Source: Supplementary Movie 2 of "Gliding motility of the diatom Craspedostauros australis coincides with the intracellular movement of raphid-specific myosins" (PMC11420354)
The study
The authors tag actin and several myosins with GFP in the raphid diatom Craspedostauros australis, a single-celled alga with a rigid silica wall that can glide on surfaces, and film them in living cells to examine what the cytoskeleton does in gliding.

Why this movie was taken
It is the stationary-cell example for GFP-actin; another movie shows a gliding cell. The living cell expresses actin tagged with GFP at its N-terminus and rests on a coverslip. TIRF microscopy detects only fluorescence close to the glass. Upper panel: composite of GFP-actin (green) and chloroplast autofluorescence (magenta), the latter also used to track cell position. Lower panel: GFP channel only (grey), registered to correct for any cell displacement. The actin of interest lies in two bundles along the cell's long axis, beneath the slit in the wall called the raphe. Acquired at 10 frames per second; the printed clock runs from 0.0 to 30.0 s. Scale bar 5 µm.

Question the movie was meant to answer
How does the GFP-actin signal behave over time, relative to the cell, in a cell that is not gliding?

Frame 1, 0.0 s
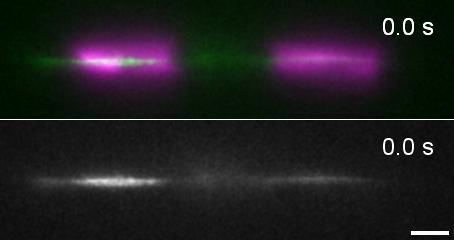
The cell is a raphid diatom whose rigid silica wall rules out crawling by changing shape. In the long-standing model of gliding, myosins walk along actin bundles just inside the plasma membrane beneath the raphe and pull on adhesive mucilage strands that pass through the slit to the substrate. Because the strands are anchored, the cell moves the opposite way. The actin would then be the track, and this movie asks whether that track itself shifts, flows or remodels when the cell is not gliding.

At the start, GFP-actin is concentrated in a narrow line along the cell's long axis, as expected for raphe-associated bundles; the two bundles are not resolved from each other here. The line is strongest beneath one of the two chloroplasts, fainter beneath the other, and tapers toward the cell ends. This unevenness probably reflects how close each stretch lies to the glass, since TIRF signal falls steeply with distance, though local differences in filament number could contribute. Between the chloroplasts the signal is weaker and diffuse, perhaps unassembled GFP-actin in the central cytoplasm or bundles lying farther from the glass. The chloroplasts provide the reference for cell position. A single frame cannot yet show whether the actin is static or turning over.

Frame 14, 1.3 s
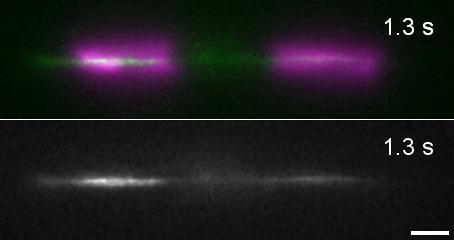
The raphe-associated actin holds its arrangement over this first 1.3 s, and the cell stays put: the chloroplasts do not move, and the GFP-actin line keeps its position, its strong stretch beneath one chloroplast and its fainter one beneath the other. Small changes in graininess along the line are no larger than the variation between neighbouring frames, so they are not evidence of filament growth, loss or transport.

Raphid diatoms commonly glide at a few micrometres per second, so bundles sliding at that speed would already have shifted by several micrometres. No such displacement is visible, which fits a track held in place, probably by attachment to the membrane or wall near the raphe. The test is incomplete: if the uneven brightness mainly reflects distance from the glass, uniformly labelled filaments could slide through it without moving the pattern. Subunit exchange could also go unseen, and slower remodelling needs a longer interval.

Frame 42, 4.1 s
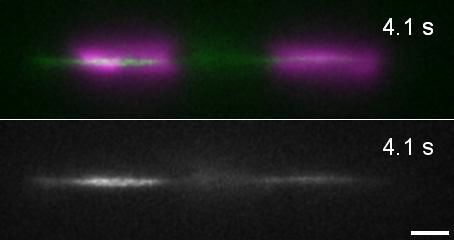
The raphe-associated actin keeps its place in the resting cell 4.1 s in, with no sign of the bundles sliding or breaking, but its brightness is not quite constant. The strong stretch beneath one chloroplast has lost a little under a tenth of its GFP-actin signal since 1.3 s, most clearly at its end nearer the cell centre, while the faint stretch beneath the other holds. The grains along the strong stretch last for seconds and change brightness in place, without moving toward either cell end. A small local loss of filaments, a slight lift away from the glass or bleaching could each explain the dimming.

Both chloroplasts stay put, but their autofluorescence has already dropped by about 16% since the start, so the light is affecting their pigments.

The longer interval tightens the limit on movement: a shift of about half a micrometre since the start should be noticeable, so any drift of the pattern is probably slower than about 0.1 µm/s, far below typical gliding speeds. Actin flow at tens of nanometres per second, as in the lamellipodia of many animal cells, could still escape notice. Myosins are unlabelled here, so whether they are idle or walking on this actin remains unknown.

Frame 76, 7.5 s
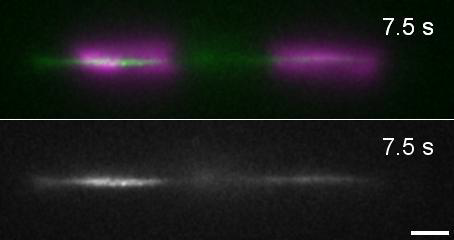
The resting diatom keeps its raphe-associated actin in place between 4.1 and 7.5 s, with no visible sliding or breakage, while brightness redistributes within the strong stretch. One grain on one flank of the line brightens where it sits, grains on the opposite flank fade, and the end nearer the cell centre keeps dimming, by roughly a tenth in this interval. None of these grains travels toward either cell end. Because brightening and fading occur side by side, bleaching alone cannot account for the pattern; small changes in filament height above the glass, or local exchange of labelled actin, are more likely.

The faint stretch persists unchanged beneath the other chloroplast, and the diffuse GFP-actin between the chloroplasts does not gather into new filaments. Both chloroplasts remain still, and their autofluorescence continues to fall.

With the pattern within about half a micrometre of its starting position after 7.5 s, any steady drift is probably below roughly 0.07 µm/s. This modestly strengthens the case for actin as an anchored track rather than a moving belt, at least while the cell rests. Balanced subunit exchange remains possible; photobleaching a short stretch and watching its recovery would test it.

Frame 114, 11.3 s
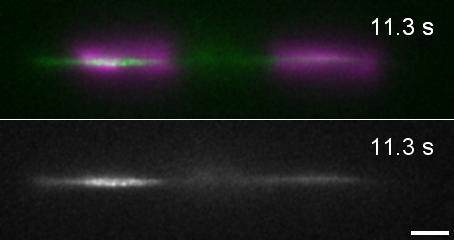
The raphe-associated actin still does not slide between 7.5 and 11.3 s, but the strong stretch changes along its length. Its middle brightens, with a new grain appearing and older ones strengthening on one flank, while its end nearer the cell centre falls by about another 15%, to roughly two-thirds of its starting brightness. The bright part of the bundle therefore becomes shorter without the remaining grains moving. The faint stretch does not change. Opposite changes a few micrometres apart suggest a slight flexing or tilt of the bundle relative to the glass, although local filament gain and loss would look similar.

With the pattern still within about half a micrometre of its starting position, steady drift is probably below about 0.045 µm/s. That begins to exclude the faster end of the tens-of-nanometres-per-second actin flow that could earlier have gone unnoticed, though not slower flow or sliding of evenly labelled filaments.

Stillness at rest has two possible causes: the bundles may be anchored firmly enough to resist myosin pulling, or the myosins may be exerting little net force on them. This cell cannot separate these; a gliding cell, whose actin should be under load, is the more demanding test.

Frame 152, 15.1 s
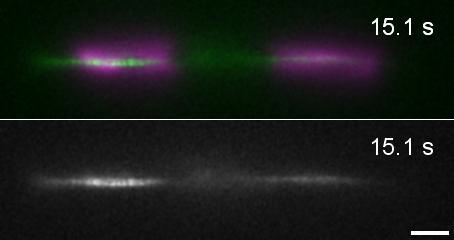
The resting diatom's raphe-associated actin shows no resolvable movement between 11.3 and 15.1 s, while the grains of its strong stretch become more distinct. The brightest grain strengthens markedly at a fixed position, and neighbouring grains sit about a micrometre apart, also without travelling. This contrast builds over several seconds, so it is a real, slow change in the local GFP-actin signal and not frame-to-frame noise. The grains probably mark places where the bundle is denser or nearer the glass. If they are dense places, they act as marks on the actin itself, and their stillness argues against sliding filaments; if wall shape sets them, filaments could still slide past.

At halfway through the recording, the overall pattern remains within about half a micrometre of its start, so its steady drift is probably below about 0.033 µm/s.

The weak, diffuse zone between the two stretches also persists, which argues against a brief fluctuation. In C. australis a silica central nodule interrupts the raphe at mid-cell, and the wall there curves inward and cannot touch the substrate (PMC13056149). This zone therefore probably reflects, at least in part, wall architecture holding the actin farther from the glass, although the nodule itself is not visible here.

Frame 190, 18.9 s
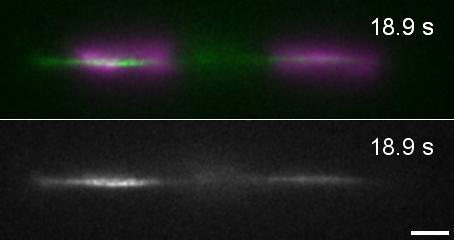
The resting diatom again keeps its raphe-associated actin in place between 15.1 and 18.9 s, with no resolvable sliding. The grains in the strong stretch remain distinct through this interval: one strengthens while the brightest begins to fade, each at its own position. The balance across the line has also changed since the start. The flank that was brighter at first is now the dimmer one along the middle of the stretch, and the line's centre has shifted sideways by about 0.1 µm, whereas the faint stretch and the chloroplasts have not shifted by as much as half of that. The two bundles could be changing in relative brightness, or the line could be flexing or rolling slightly; they are too close together here to tell.

With the pattern still within about half a micrometre of its start along the cell axis, steady drift is probably below about 0.026 µm/s. In other raphid diatoms, actin-disrupting drugs reversibly stop gliding, so the filaments are needed for motility. Here the bundles persist without visible gliding, so having them assembled is evidently not enough to produce movement; myosin activity, adhesion to the glass or both may be limiting.

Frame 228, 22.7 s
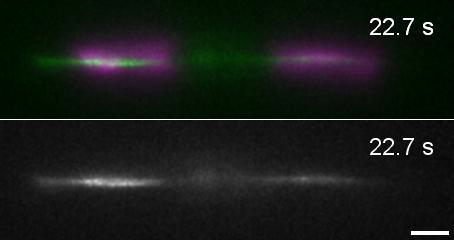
The resting diatom keeps its raphe-associated actin in place between 18.9 and 22.7 s, with no resolvable sliding or breakage. The grains that had stood out in the strong stretch dim in place, so its texture becomes smoother while its overall brightness drops only a few per cent. The faint stretch stays beneath the other chloroplast. The chloroplasts also hold still in the composite, so the stillness in the lower panel is not simply produced by registering away cell movement. Any steady drift of the pattern is now probably below about 0.022 µm/s.

The diffuse GFP-actin between the chloroplasts keeps one brighter core, about 2.5 µm across, at the same place as at the start. Its width varies slightly without a trend, and it forms no filament, so this is not assembly; it is more likely a fixed region of cytoplasm richer in GFP-actin or nearer the glass. Turnover within the bundles remains untested: filaments exchanging subunits at staggered positions could renew a bundle without shifting its outline, and the slow brightening and dimming of the grains would be compatible with that.

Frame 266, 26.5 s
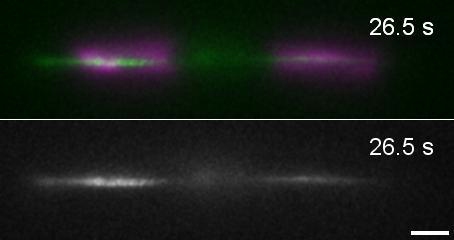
The resting diatom leaves its raphe-associated actin in place between 22.7 and 26.5 s, but the strong stretch reaches its dimmest point so far, close to a fifth below its starting GFP-actin signal. One of its grains fades away where it sits, and none travels. The faint stretch has lost only a few per cent, so the change is largely local to the strong stretch; bleaching may contribute, but filament loss or a slight lift from the glass is also possible. The diffuse GFP-actin between the chloroplasts does not change. Any steady drift of the pattern is now probably below about 0.019 µm/s.

A standing track would suit the way raphid diatoms are known to move, alternating glides with stops and reversals. How often they do so differs between species (PMC11962607); C. australis reverses only about once per millimetre travelled on hydrophobic glass (PMC13056149), which is several minutes at its usual speed of about 2 µm/s. If the bundles persist through pauses, the cell could probably resume gliding by changing myosin activity or adhesion, without first rebuilding its actin. This cell neither restarts nor reverses here, so that advantage remains a guess.

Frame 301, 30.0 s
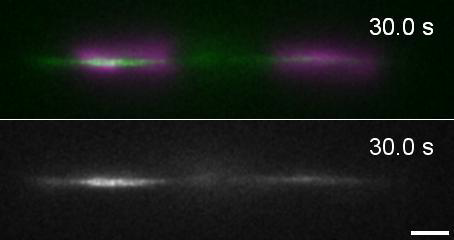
The resting diatom keeps its raphe-associated actin in place to the end of the recording, with no resolvable sliding or breakage between 26.5 and 30.0 s. The strong stretch regains about 5% of its GFP-actin signal as grains in its middle brighten. A recovery cannot come from bleaching, so at least part of the brightness change reflects the actin itself or its height above the glass. The end nearer the cell centre does not recover and stays more than a third dimmer than at the start. The diffuse GFP-actin between the chloroplasts is unchanged in shape, and chloroplast autofluorescence has fallen to a little over half.

Over 30 s, then, the GFP-actin pattern stays fixed relative to the cell while its brightness redistributes, with any steady drift probably below about 0.017 µm/s, roughly a hundredfold slower than the usual C. australis gliding speed of about 2 µm/s (PMC13056149). That fits a persistent, anchored track along which myosins could move, and gives a baseline for the gliding cell. If actin there also stays fixed relative to the chloroplasts, bulk movement of the bundles would be an unlikely source of gliding. Sliding of evenly labelled filaments and balanced subunit exchange remain untested.

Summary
Raphid diatoms have rigid silica walls, so they glide without changing shape. In the long-standing model, myosins walk along actin bundles beneath the raphe and pull on adhesive strands anchored to the substrate, which moves the cell the opposite way. Only the actin track is labelled here, and the cell rests throughout.

At 0.0 s, GFP-actin forms a line along the cell's long axis, strong beneath one chloroplast, faint beneath the other, and diffuse between them. This arrangement is still present at 4.1, 15.1, 22.7 and 30.0 s, relative to chloroplasts that stay in place. Within it, brightness changes slowly. Grains in the strong stretch persist for seconds and brighten or fade where they sit, standing out most between about 15 and 19 s. The end of that stretch nearer the cell centre dims by about a third over the first 11 s and does not recover. The bundles do not visibly slide or break. The actin therefore behaves as a persistent structure, probably anchored near the raphe, whose local amount or distance from the glass still changes while the cell is idle.

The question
In this non-gliding cell, the GFP-actin pattern stays fixed relative to the cell for 30 s. Comparing 0.0 with 30.0 s shows this best, and the most lasting grain in the strong stretch stays within about 0.1 µm throughout. The unregistered composite confirms that the chloroplasts stay put, so registration did not create the stillness. With whole-pattern shifts under about half a micrometre, steady drift is probably below 0.017 µm/s.

The movie answers clearly for position, but only partly for the filaments. Fixed grains argue against sliding if they are dense places in the bundle, but not if the wall's shape sets them. Exchange of subunits could underlie the brightness changes, as could small changes in height. One resting cell also cannot show what actin does during gliding; in the companion movie of a gliding cell, GFP-actin grains likewise keep their places relative to the cell while it travels about 30 µm.

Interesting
Chloroplast autofluorescence falls from the first seconds, by about 16% at 4.1 s and 45% at 30.0 s, while the strong GFP-actin stretch loses only about 15%. I am confident of the dimming but not its cause: photoprotective quenching, which can begin within seconds of strong light (PMC6208626), changing photochemistry or bleaching. Recovery in darkness, with and without a xanthophyll-cycle inhibitor, would help separate these. If the light stresses the cell, it might also affect motility.

The diffuse GFP-actin between the chloroplasts keeps a core about 2.5 µm across at one place throughout. It could be an unassembled pool around the nucleus, which occupies the central cytoplasm in many raphid diatoms. A diffuse central signal also appears in the companion movie of a stationary cell with a GFP-tagged myosin, so it may not be specific to actin. Confidence is low; a DNA dye, a free-GFP control and confocal sections would test it.

The grains of the strong stretch seem to lie on two rows about 0.3 µm apart. Along its middle, the brighter row at the start becomes the dimmer by 18.9 s, and the two are nearly equal again by 30.0 s. These might be the two bundles, each changing in brightness, or one line that flexes or rolls slightly. Confidence is low, because the spacing is near the resolution limit; super-resolution imaging of phalloidin-stained cells could decide.

